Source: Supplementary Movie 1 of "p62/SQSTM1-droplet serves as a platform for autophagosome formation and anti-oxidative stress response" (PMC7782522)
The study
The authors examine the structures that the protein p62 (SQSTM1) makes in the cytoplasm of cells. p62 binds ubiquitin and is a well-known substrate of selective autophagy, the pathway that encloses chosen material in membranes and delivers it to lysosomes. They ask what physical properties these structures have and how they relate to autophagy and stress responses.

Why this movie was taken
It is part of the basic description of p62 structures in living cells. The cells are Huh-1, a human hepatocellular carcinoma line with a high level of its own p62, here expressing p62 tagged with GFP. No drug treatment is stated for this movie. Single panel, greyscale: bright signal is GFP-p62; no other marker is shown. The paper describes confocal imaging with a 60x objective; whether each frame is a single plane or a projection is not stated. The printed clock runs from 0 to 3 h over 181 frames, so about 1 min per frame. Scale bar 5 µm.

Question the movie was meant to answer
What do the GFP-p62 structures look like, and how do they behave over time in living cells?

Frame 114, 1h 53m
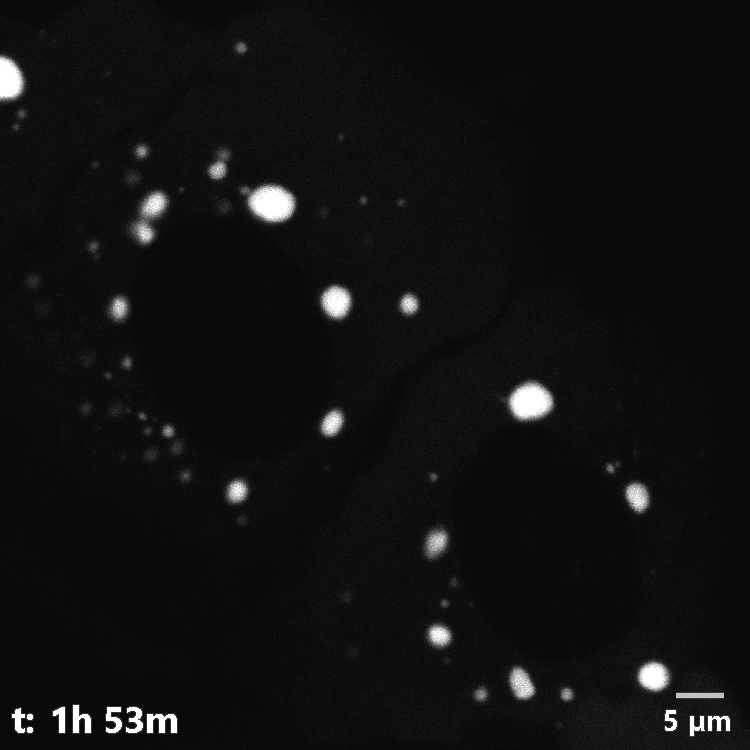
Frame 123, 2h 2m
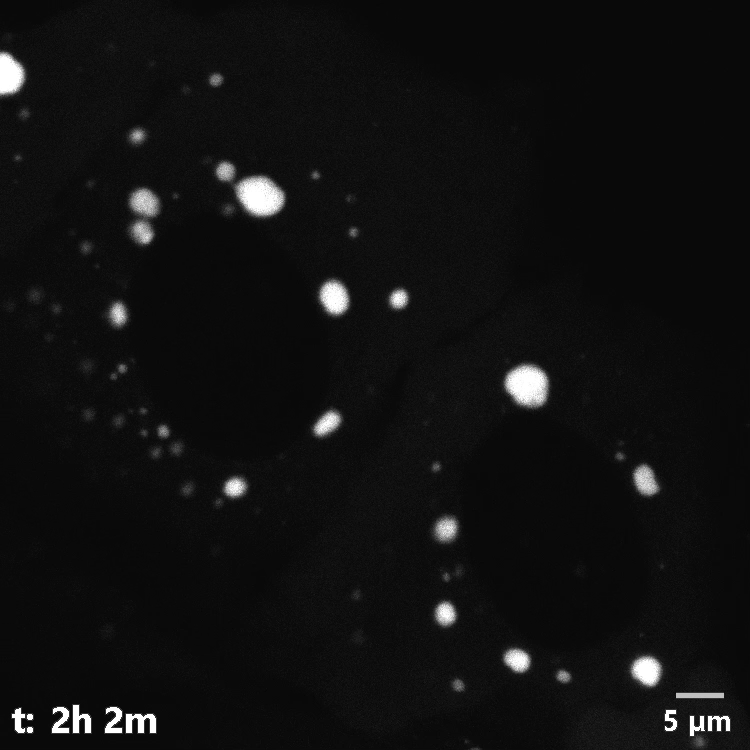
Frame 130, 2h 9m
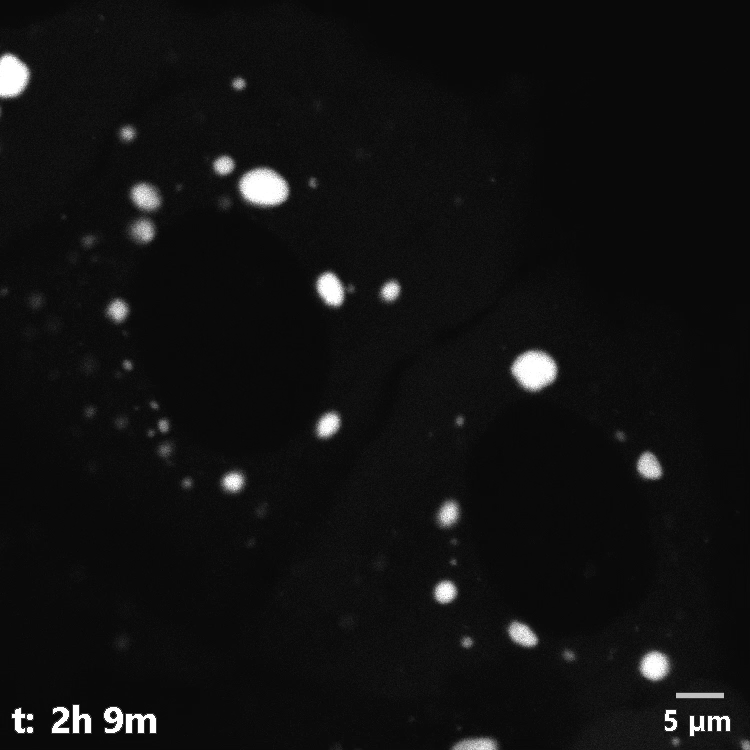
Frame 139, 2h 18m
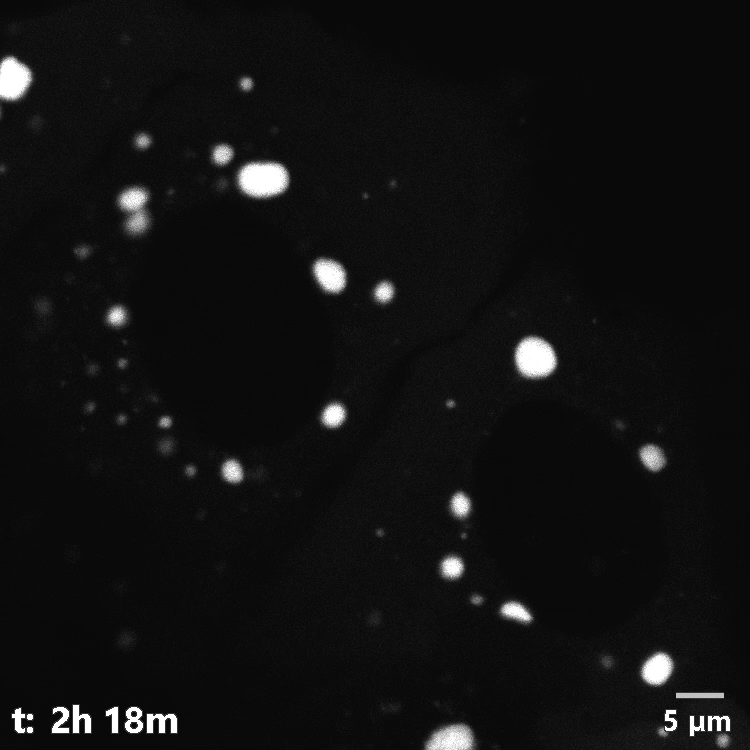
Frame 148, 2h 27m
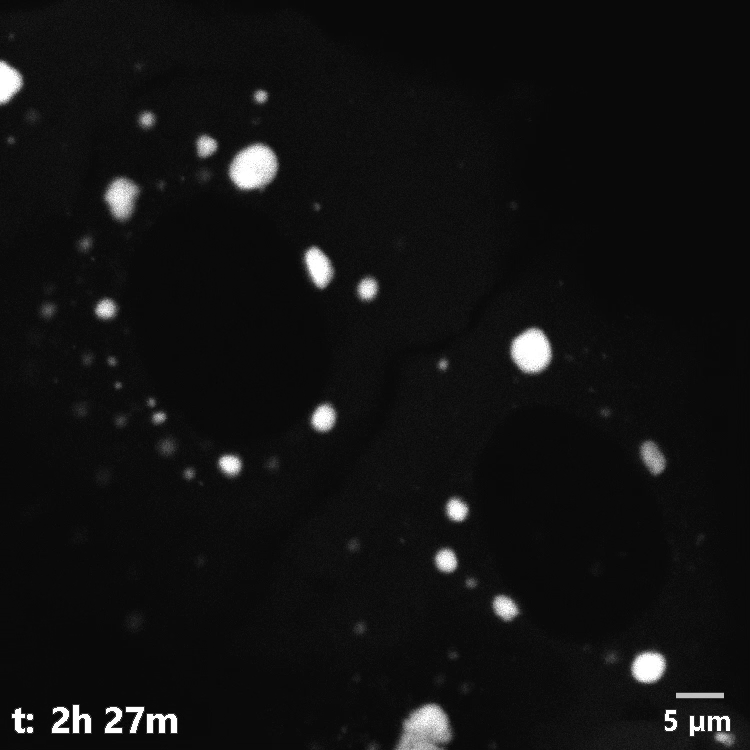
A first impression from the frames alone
Long contact without fusion, then abrupt joining. The frames show two bodies lying close or touching with a visible boundary from about 1h 42m. The boundary fills at about 2h 20m-2h 21m, and a waisted and then club-shaped single body follows. Other pairs in the same cytoplasm join within a minute or two of contact. Inference: the rate-limiting step is removal of something between the surfaces, such as an ER sheet, phagophore membrane or protein coat, rather than the viscosity of the droplets. A depth offset that slowly closed is the main alternative.

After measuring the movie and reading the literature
Neighbouring p62 droplets linger, then join
In one film, one pair of p62 droplets stayed close for about 35 minutes, with a gap that widened midway, and then joined within about two minutes; whether anything held them apart cannot be told from this film.

The cause of the delay cannot be tested here: there is one channel, no z-stack and no membrane marker.

p62 bodies grow partly by fusing. The first reader proposed that one pair in a Huh-1 cell touched for nearly 40 minutes before joining abruptly, while other pairs joined at once, and inferred removal of something between the surfaces.

The joining is real, in one of one named pair. Two bodies stay near one another from about 1h42, and the dark line between them fills between frames 138 and 141 (valley 0.36, 0.66, 0.86, 0.96). In-plane signal is conserved at the join, and the neck smooths over about seven minutes.

Unbroken contact is not supported. The pair approaches, the lower body shows sharp and blurred lobes (frames 114-122), and a clear gap reopens (124-130, valley down to 0.10). The final approach lasts about eight minutes. The contrast with other pairs is weak: 0 of 4 other joins checked by eye took under two minutes (about 5, 8, 12 and 30), and one pair parted. That count is biased, because my filter required three near-contact frames; at least one other listed pair joined within about four minutes.

A single plane cannot show whether the bodies touched. Simulated touching spheres cut off-equator resemble frames 137-138, so a contact delay of a few minutes remains possible. Earlier separations (28-37 px) exceed those of the touching pairs simulated. I judge slow encounter, partly in depth, the best account for this pair (about 55%, inferred). That viscosity is unimportant is unsupported: reshaping takes minutes, and the paper reports FRAP recovery of 9.2 minutes and calls the bodies gels.

A barrier remains possible. The paper's EM shows ER and phagophores around p62 gels, in MEFs after arsenite. Of three other movies opened, one (Movie 7) has a pair that stays near for about 130 minutes and is then one body, sampled too coarsely to show an abrupt join. Another (Movie 6) has one pair side by side for about 100 minutes that never joins; its facing sides look flattened by eye. This goes against pure drift. Those cells express a decoy that sequesters Atg8 proteins, which weakens an LC3-dependent phagophore as separator but not ER or a slow gel surface. Movie 5 was untestable.

The paper says only that bodies 'occasionally fuse'. Arrested merging is known from theory, and ER acts on P-body fission. The new part is small: one measured history and one unfused pair. Decisive test: z-stacks with an ER marker on many pairs.

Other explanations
(1) A structure between the bodies (ER sheet, phagophore, coat), about 20%. FOR: the paper's EM shows ER and phagophores around and between p62 gels (Fig. 2; text), in MEFs after arsenite; the Movie 6 pair looks flattened on its facing sides by eye (not measured). AGAINST: no membrane marker; the gap reopens to micrometre scale. HyD-LIR-Venus sequesters Atg8 proteins in the Movie 6 cells, which weakens an LC3-dependent phagophore there; it leaves ER open, and WIPI2 still marks p62 gels (in hepatocytes). UNTESTED here.

(2) Slow fusion intrinsic to a gel, about 20%. FOR: FRAP recovery 9.2 min; about 7 min to smooth the neck; simulated sticker-spacer condensates can arrest. AGAINST: once bridged, the valley fills in about 2 min.

(3) Optical overlap without fusion, about 5%. AGAINST: one outline to frame 181 and a neck that smooths out.

(4) Frame or display artefact: unlikely; no repeated frames and low saturation before the join.

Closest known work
NEAREST, opened: PMC7782522 (source). Same movie; reports occasional fusion, gel-like FRAP and ER/phagophores around gels; gives no delay before fusion. Left as new: only a measured approach-part-join history for one pair and one pair in Movie 6 that stays adjacent unfused.
PMC8649403 (opened): GFP-p62 wild type and mutants 'occasionally fused', FRAP t50 3.74 min; no delay in passages read.
PMC10088059 (opened): ER tubules mark where P-bodies and stress granules divide; fission, not delayed fusion, not p62.
PMC11788481 (opened): simulations of arrested condensate merging; theory, not p62.
PMC8811844 and PMC11243323 (not opened; abstract listing only): arrested or unexpectedly slow coalescence in vitro.

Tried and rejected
Unbroken contact from frame 103: rejected by the gap at frames 124-130. 'Other pairs join in 1-2 min' as a general rule: 0 of 4 checked joins, but my filter under-counts quick joins, so not fully refuted. Reading valley or edge fit as a 3D gap: rejected; simulated touching bodies give valleys from about 0.1 to 0.9 depending on tilt and plane. Movie 6 pair merging by 50 min: rejected; the tracker stopped at frame 212 because one body went out of focus behind the other, and two bodies return by frame 393. Its valley (mostly 0.3-0.5, raw ratio, frames 17-209) is likewise no proof of contact. The automatic pair list also contained texture inside single bodies and scale-bar text; ignored.

